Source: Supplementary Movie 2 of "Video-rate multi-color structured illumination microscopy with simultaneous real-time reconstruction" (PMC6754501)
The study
The authors build a two-beam structured illumination microscope (SIM) with graphics-card image reconstruction, so that the reconstructed image is displayed during acquisition, and try it on beads and on living cells.

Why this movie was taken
It is the single-colour live-cell test. Living human U2OS osteosarcoma cells are stained with MitoTracker Green, which labels mitochondrial membranes and, to some extent as background, the endoplasmic reticulum; no other treatment is described. Images are greyscale. The left panel is the SIM reconstruction and the right panel is the wide-field view of the same area (scale bars 5 µm). In part of the movie a dotted box marks a region shown enlarged below (scale bars 1 µm). Display brightness differs between the first and last frames; whether the contrast setting was changed is not stated. Each SIM image combines nine raw frames of 5 ms exposure. It is a time-lapse, but the interval and total duration are not given and no clock is printed.

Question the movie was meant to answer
How do the labelled structures appear in the SIM and wide-field views, and what, if anything, changes in them over time?

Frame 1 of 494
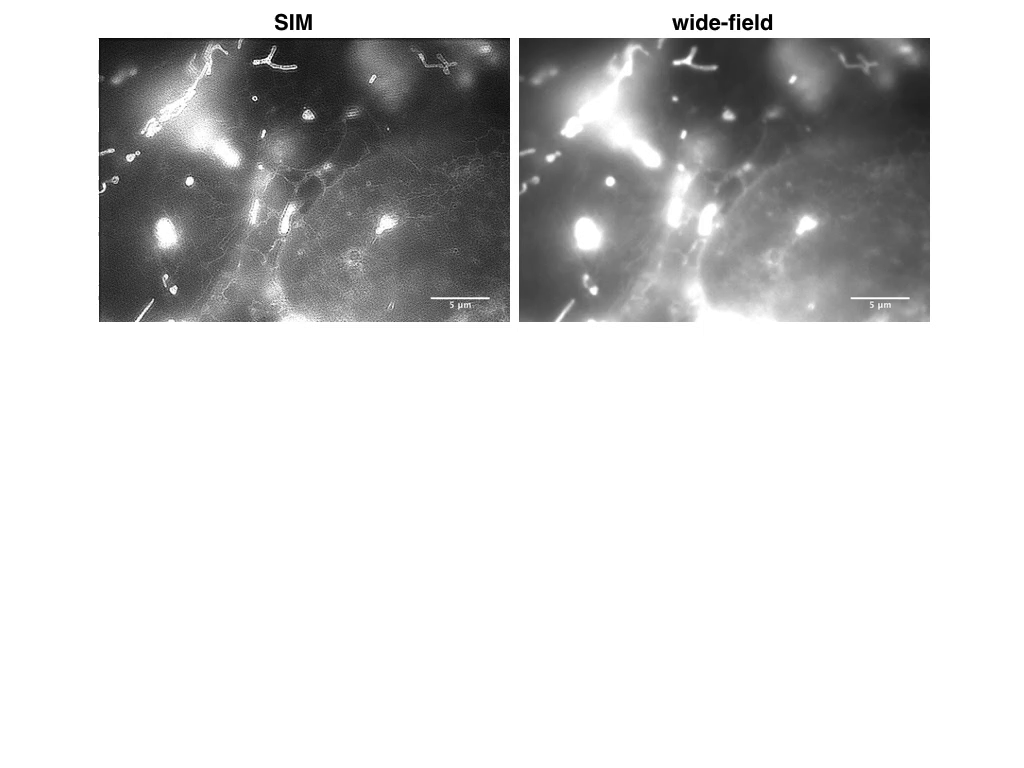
These U2OS cells hold two membrane systems that MitoTracker Green makes visible: mitochondria, which take up most of the dye, and the endoplasmic reticulum (ER), which takes up a little. Mitochondria make ATP across their inner membrane. In living cells generally, they travel on microtubules, fuse and divide, while ER tubules slide, branch and join at three-way junctions, often touching mitochondria and marking where they divide. No drug is applied, so the movie probes the cells' ordinary organelle behaviour, and whether SIM can follow it.

At the start the mitochondrial population is mixed and sparse. Separate short rods and rounded bodies lie alongside a few longer or branched ones, including a Y-shaped mitochondrion near the top. Such variety fits a balance of fusion and division, though one frame shows neither. In SIM several mitochondria have bright rims and darker interiors, as expected for labelled membranes, although reconstruction can exaggerate edges; wide-field blends them into solid rods. Between them, thin threads meet in an open mesh, probably tubular ER, which wide-field largely loses in haze. The broad hazy area at right is probably a thicker part of a cell, with light from labelled membrane outside the focal plane. The brightest bodies are saturated, so their internal structure cannot be judged.

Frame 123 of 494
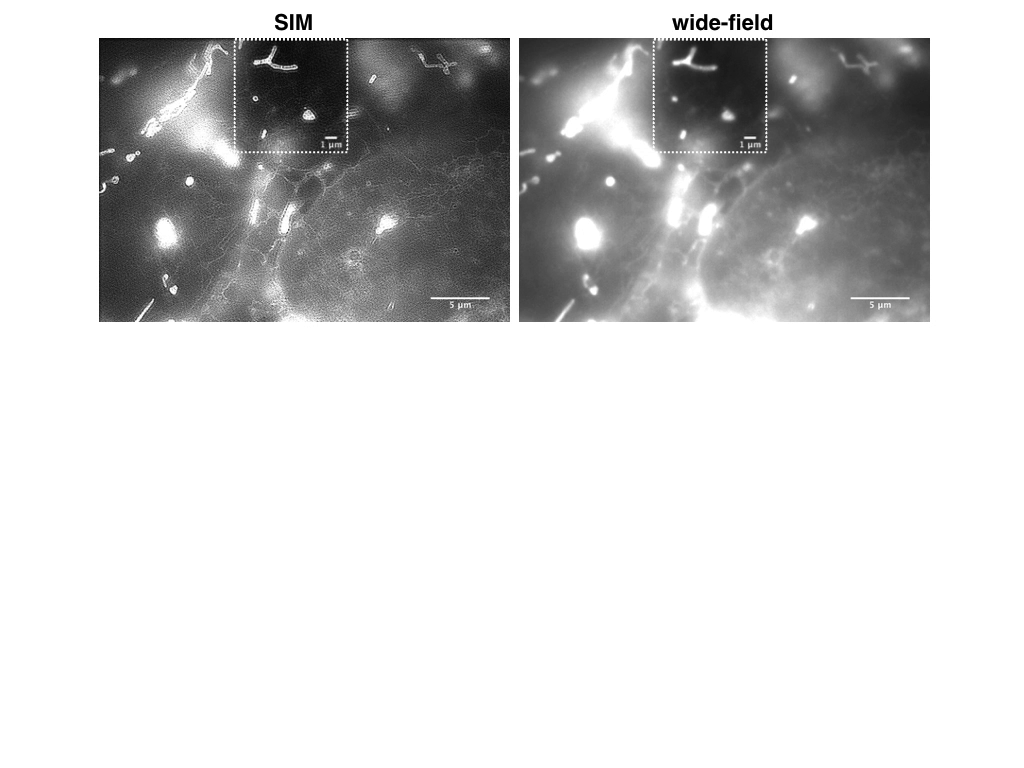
Neither organelle system visibly changes over this interval: the Y-shaped mitochondrion keeps its three arms, the separate rods and rounded bodies keep their positions, and even the fine, probably ER, mesh keeps the same threads and junctions. In living cells generally, peripheral ER tubules slide and rejoin within seconds, so a mesh this constant suggests that very little real time has passed, or that the movie is holding one image while the dotted box is introduced. The stillness is therefore not evidence that the mitochondria or ER are immobile or damaged.

The box picks out the Y-shaped mitochondrion and a few small neighbours, probably mitochondria too. The darker background inside it, and the fading of faint threads there, come with the box and most likely reflect a display rescaling; they should not be read as ER retreating or losing dye.

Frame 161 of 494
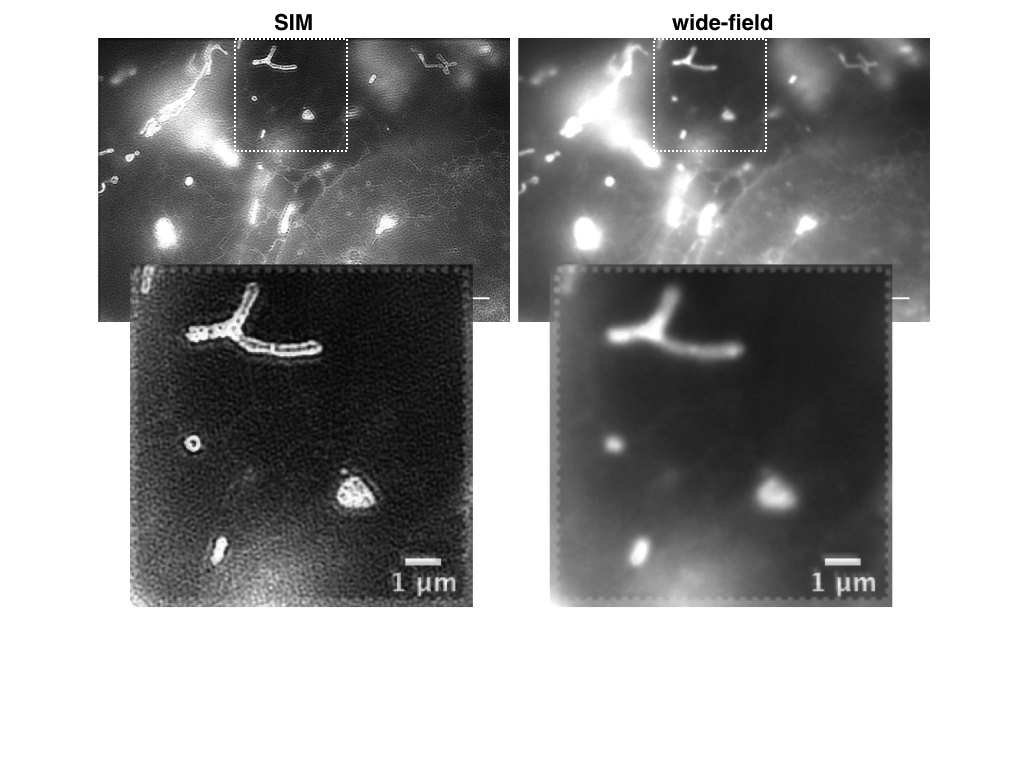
The mitochondria do not visibly change: the Y-shaped one keeps its three arms and branch point, and its small neighbours stay put while the boxed area is enlarged, so no fusion, division or transport is seen.

The enlargement shows how the dye sits in them. In SIM the arms of the Y have two bright edges around a darker core, as expected for a tube whose dye is in its membranes; wide-field merges them. The outer and inner membranes lie only tens of nanometres apart, too close to separate here, so each edge is probably the whole envelope. Bright crossbars in the arms could be cristae, the inner membrane's folds, but background-like reconstruction grain could mimic them. The small ring is probably a rounded mitochondrion or vesicle, and the mottled triangular body may be a compact or clumped mitochondrion.

The original region, uncovered again, is lighter, supporting the earlier reading that its darkening was display rescaling.

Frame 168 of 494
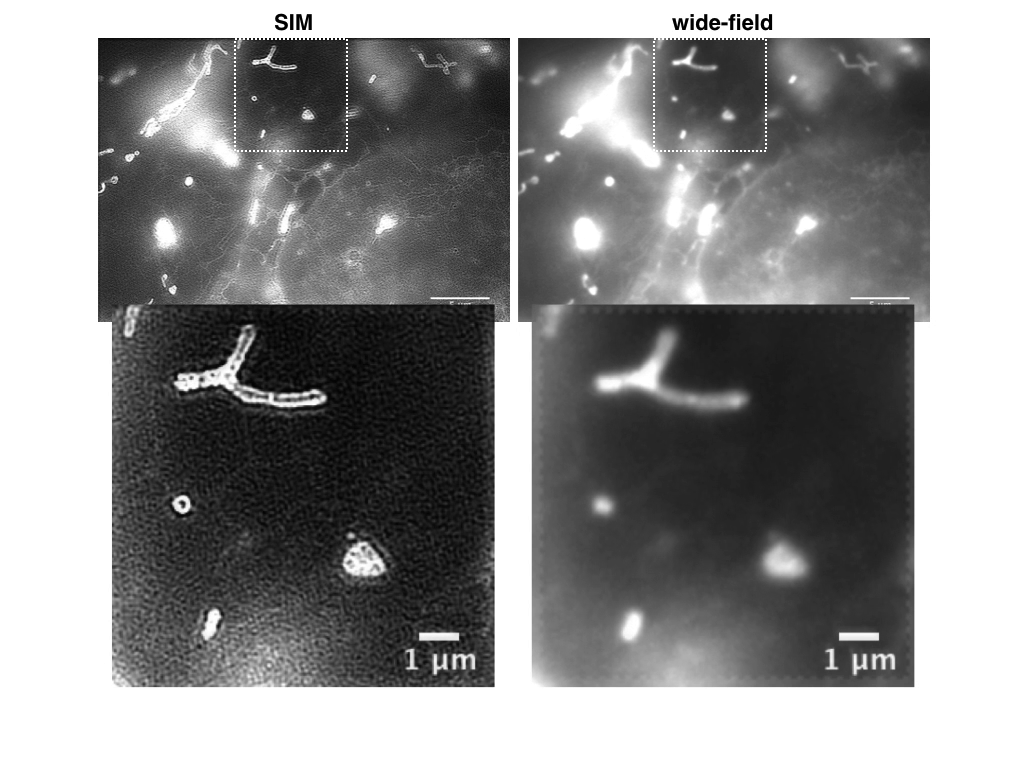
The mitochondria do not visibly change. The Y-shaped one keeps its branch point and all three arms, and the ring, the short rod and the mottled body keep their relative places. They grow only because the enlargement is still expanding, in step with its scale bar, so this is not swelling. The chain of small mitochondria and the ER-like mesh that reappear below it were merely uncovered and did not move in.

Against the 1 µm bar, the arms of the Y are roughly 0.4 µm across, a normal mitochondrial width, so nothing suggests swelling. The bright crossbar in the long arm stays at the same point, but this does not strengthen the case for a crista: the movie is probably still holding one image, and a reconstruction artefact in that image would persist just as well. Whether these mitochondria move, fuse or divide remains untested.

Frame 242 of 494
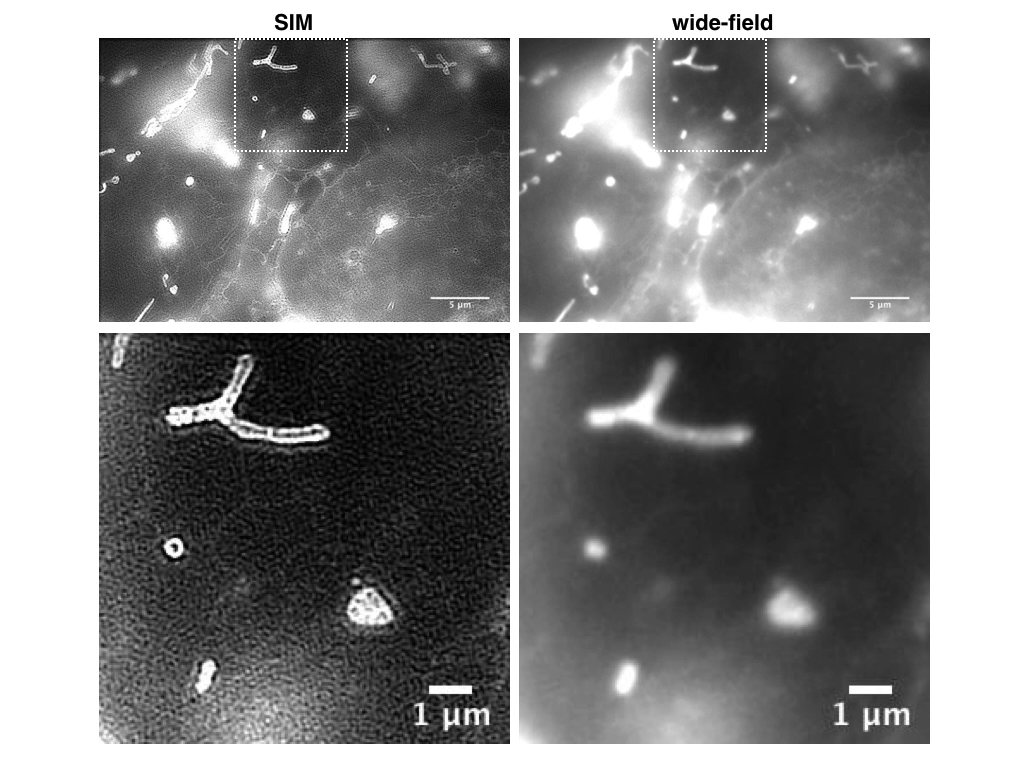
The mitochondria show no biological change: the Y-shaped one keeps its three arms, branch point and crossbar, and the ring, rod and mottled body stay in register as the enlargement reaches full size. Even the fine background grain looks the same late in the interval. Grain should differ between separate exposures, so this strengthens the earlier reading that one image is being held, and neither organelle motion nor stability can be inferred. The thin, straight mitochondrion near the lower edge of the overview was only uncovered, and did not arrive by transport.

The full-size view does help with the ring. It is about 0.4 µm across, matching the width of the Y's arms, so it could be a small spherical mitochondrion or a tube seen end-on, with labelled envelope around a dimmer interior. Wide-field shows only a filled spot. A non-mitochondrial vesicle remains possible, and nothing here shows that it was pinched off by division.

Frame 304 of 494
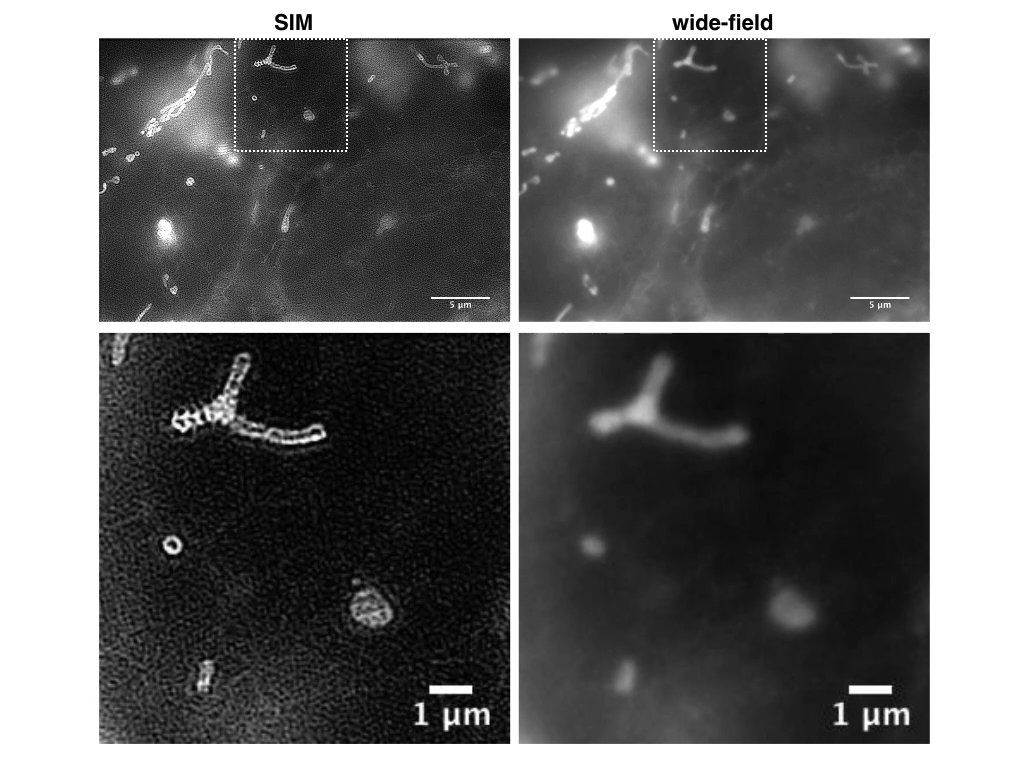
The time series is now running, and the mitochondria mostly hold their positions while MitoTracker Green signal falls; the wide-field average drops by about 40%. The ER-like mesh and cell haze dim too, so bleaching under repeated exposure is the likeliest cause; depolarisation could contribute, but nothing here tests membrane potential. Before it fades, the mesh does remodel: near the cell edge at right, a side branch of one thread becomes a closed loop about 1.4 µm long within the first few images, and it then persists. In other cells atlastin fuses ER tubules (PMC5021524), but crossing without fusion would look the same here.

One mitochondrion changes clearly. The straight, thin one entering at the lower left draws its tip back, so its visible length falls from about 2.8 to 2.2 µm as it becomes curved and thicker. That suggests shortening rather than simple sliding out of view. The Y-shaped mitochondrion keeps its arm lengths; its left arm sways and its long arm's tip curves slightly upward. Beads in the left arm come and go between successive images, so they are not a lasting change. The mottled body loses its corners without changing area, and the ring moves only about 0.1 µm. No division is seen.

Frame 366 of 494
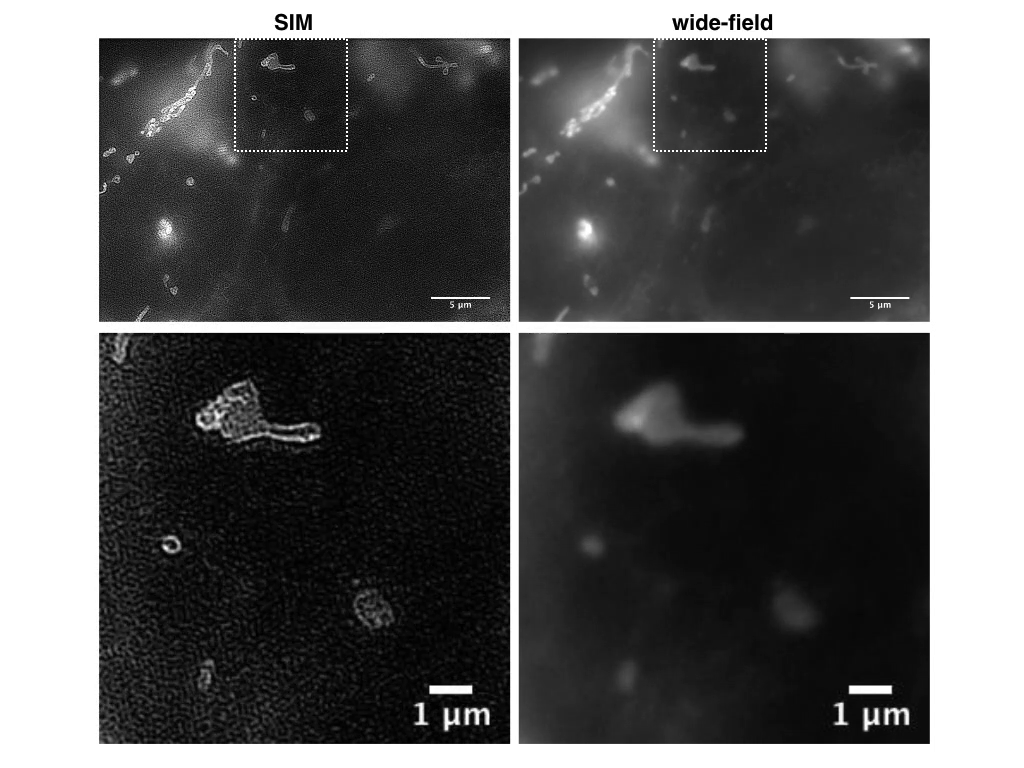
The Y-shaped mitochondrion is losing its tubular form: two arms draw in and the branch point spreads into a roughly triangular, sheet-like body. The left arm begins to shorten as the membrane opens between the upper and long arms; the upper arm then draws in, and the angle between left and upper arms fills last. The broad part reaches about 1.7 µm² within some eight images, then changes little. Both shortened tips move inward about 0.6 µm, while the long arm's tip moves only about 0.1 µm and its outer part stays a thin tube.

The envelope stays continuous in both views, so this is remodelling rather than division. The outline stays angular, the outlined area grows only about 10%, and in wide-field the new sheet is little brighter than the thin long tube and much dimmer than the left arm. Flattening of membrane from the arms fits this at least as well as ballooning, but thickness and membrane potential are unmeasured. In other cells, photosensitised light damage shortens and swells mitochondria, some sooner than others (PMC10691360), so light stress remains possible.

The thin mitochondrion at the lower left finishes shortening, to about 1.8 µm visible, and stays thick. The ring and small rod mainly fade, so the response is not uniform.

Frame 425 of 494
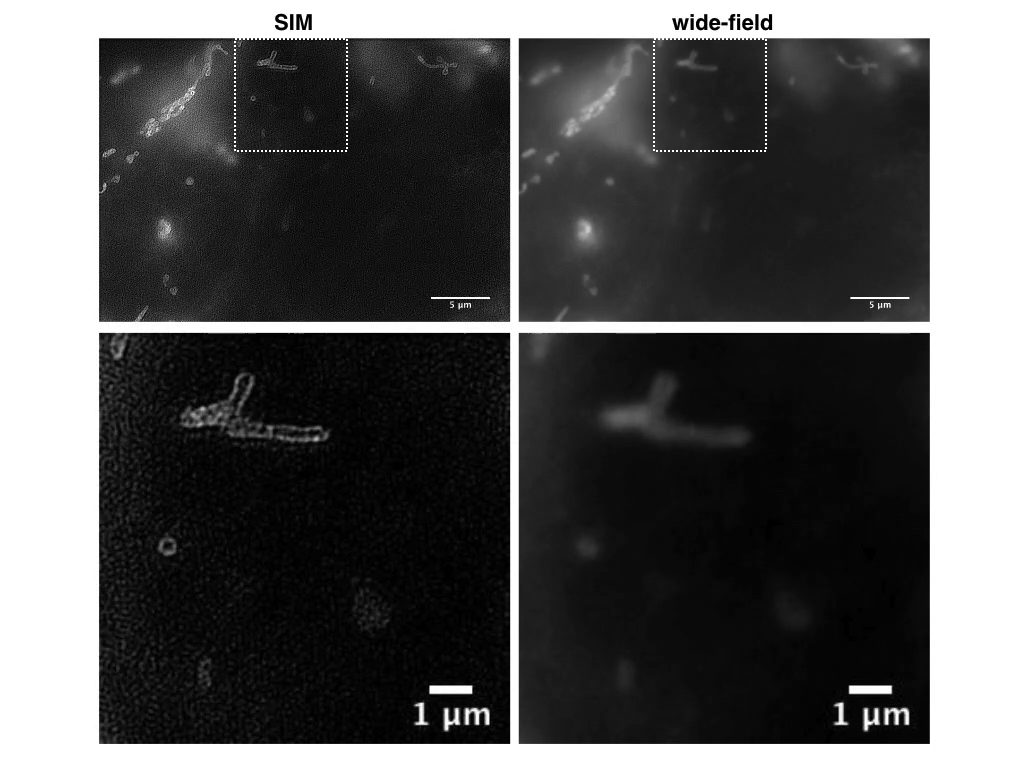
The Y-shaped mitochondrion largely regains its branched, tubular form. The notch between its left and upper arms reopens first, then the upper arm slims out of the sheet. At mid-interval most of the broad body still lies at the junction, spreading over the base of the long arm; only later does it shrink, from about 1.4 to 0.6 µm². The left tip re-extends about 0.4 µm from its retracted position. Recovery is incomplete: the left tip still ends about 0.2 µm, and the upper about 0.4 µm, short of where they were before compaction, whereas the long arm is back to its earlier length. Wide-field shows all three still joined, so no division is seen.

The change was therefore largely reversible, which argues against a lasting collapse, although brief swelling remains possible. Outward pulling by microtubule motors, or relaxation of a flattened membrane sheet back into tubes, could explain the recovery; neither the cytoskeleton nor mitochondrial volume is visible.

The mottled body does not become tubular, and the lower-left mitochondrion stays short and thick, so reversal is not general. The ring moves only about 0.1 µm. Continued dimming across organelles and haze still fits bleaching, and shows that signal loss need not track the shape change.

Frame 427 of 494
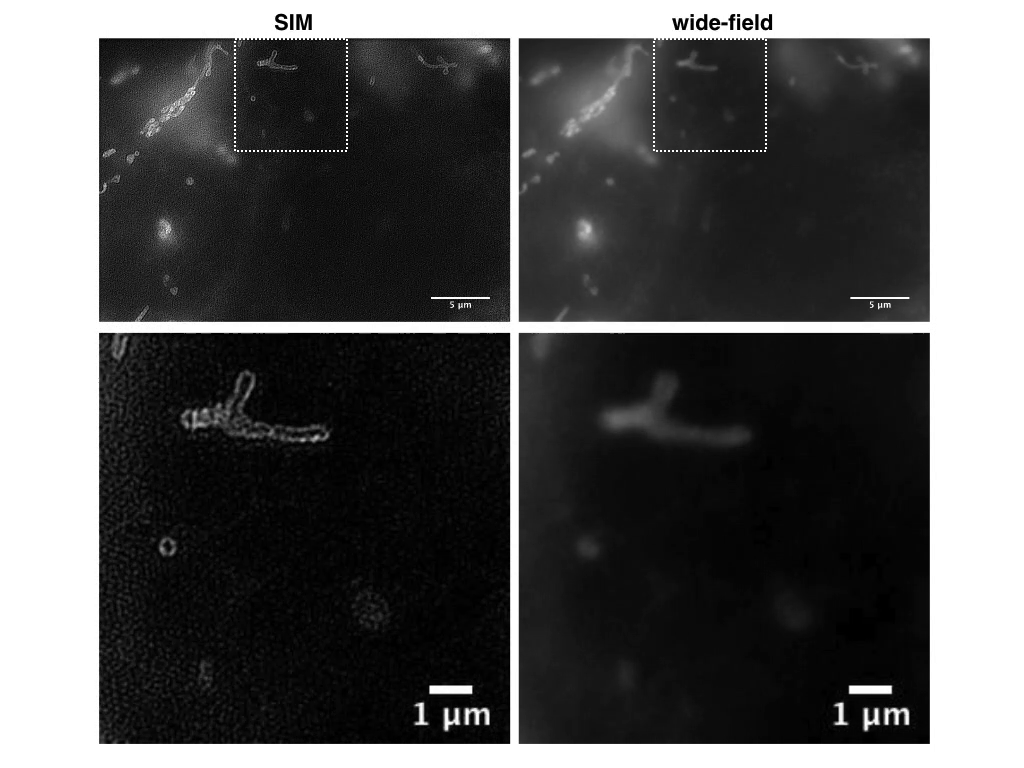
The Y-shaped mitochondrion holds its recovered branched form over this very short step: the left and long arms end where they did, the upper arm shifts by only about 0.1 µm, and wide-field shows all three still joined. No retraction, fusion or division is seen.

Its fine pattern does change. In SIM the end of the left arm, mottled before, now shows two or three bright bars across the tube. These could be cristae seen edge-on, but movement during the nine raw exposures, or reconstruction of a weak signal, can also make stripes, and wide-field cannot resolve them. Partway along the long arm the two bright edges converge near the earlier crossbar. Because the background grain has changed, random grain is a less likely cause of that feature, though a real constriction or crista is not proven; wide-field shows no break.

The ring, rod and mottled body stay put, with differences no larger than noise.

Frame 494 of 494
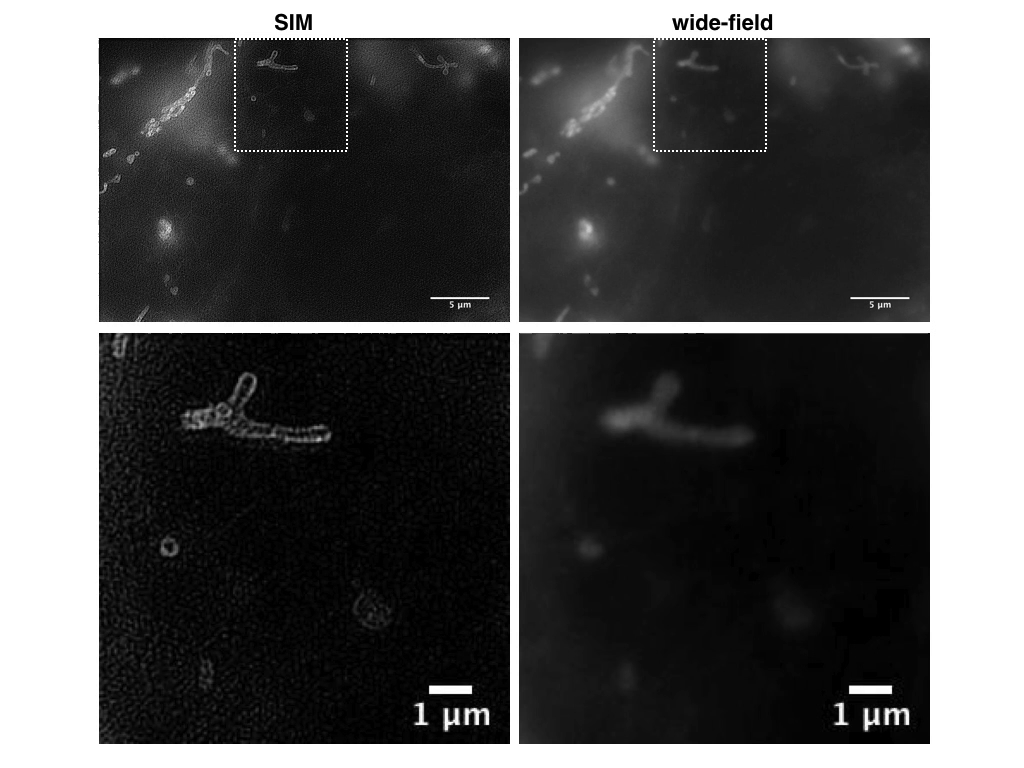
The Y-shaped mitochondrion shows no tested change beyond one further exposure: a single new image appears just after the interval begins, and the movie then holds it to the end, with the same background grain. In that image all three tips lie within about 0.1 µm of their previous positions and wide-field shows the arms still joined. No retraction, fusion or division is seen, but the long stillness that follows cannot show how long the recovered form lasts.

From one exposure to the next, only the fine pattern changes. In SIM the broad bars in the left arm give way to mottling, a small ring-like feature lies near the branch point, and fine rungs line the long arm. Cristae do remodel within seconds in other cells (PMC10643176), but a pattern seen in one exposure could equally come from noise or movement between raw frames. The long arm's converging edges run more nearly parallel, so that narrowing was not sustained.

The mottled body remains rounded, its rim somewhat clearer in SIM, and the ring barely moves. The signal is almost steady because no new exposures are shown, so this does not mean that dye loss has stopped. The unlabelled cytoskeleton leaves the cause of the Y's remodelling unresolved.

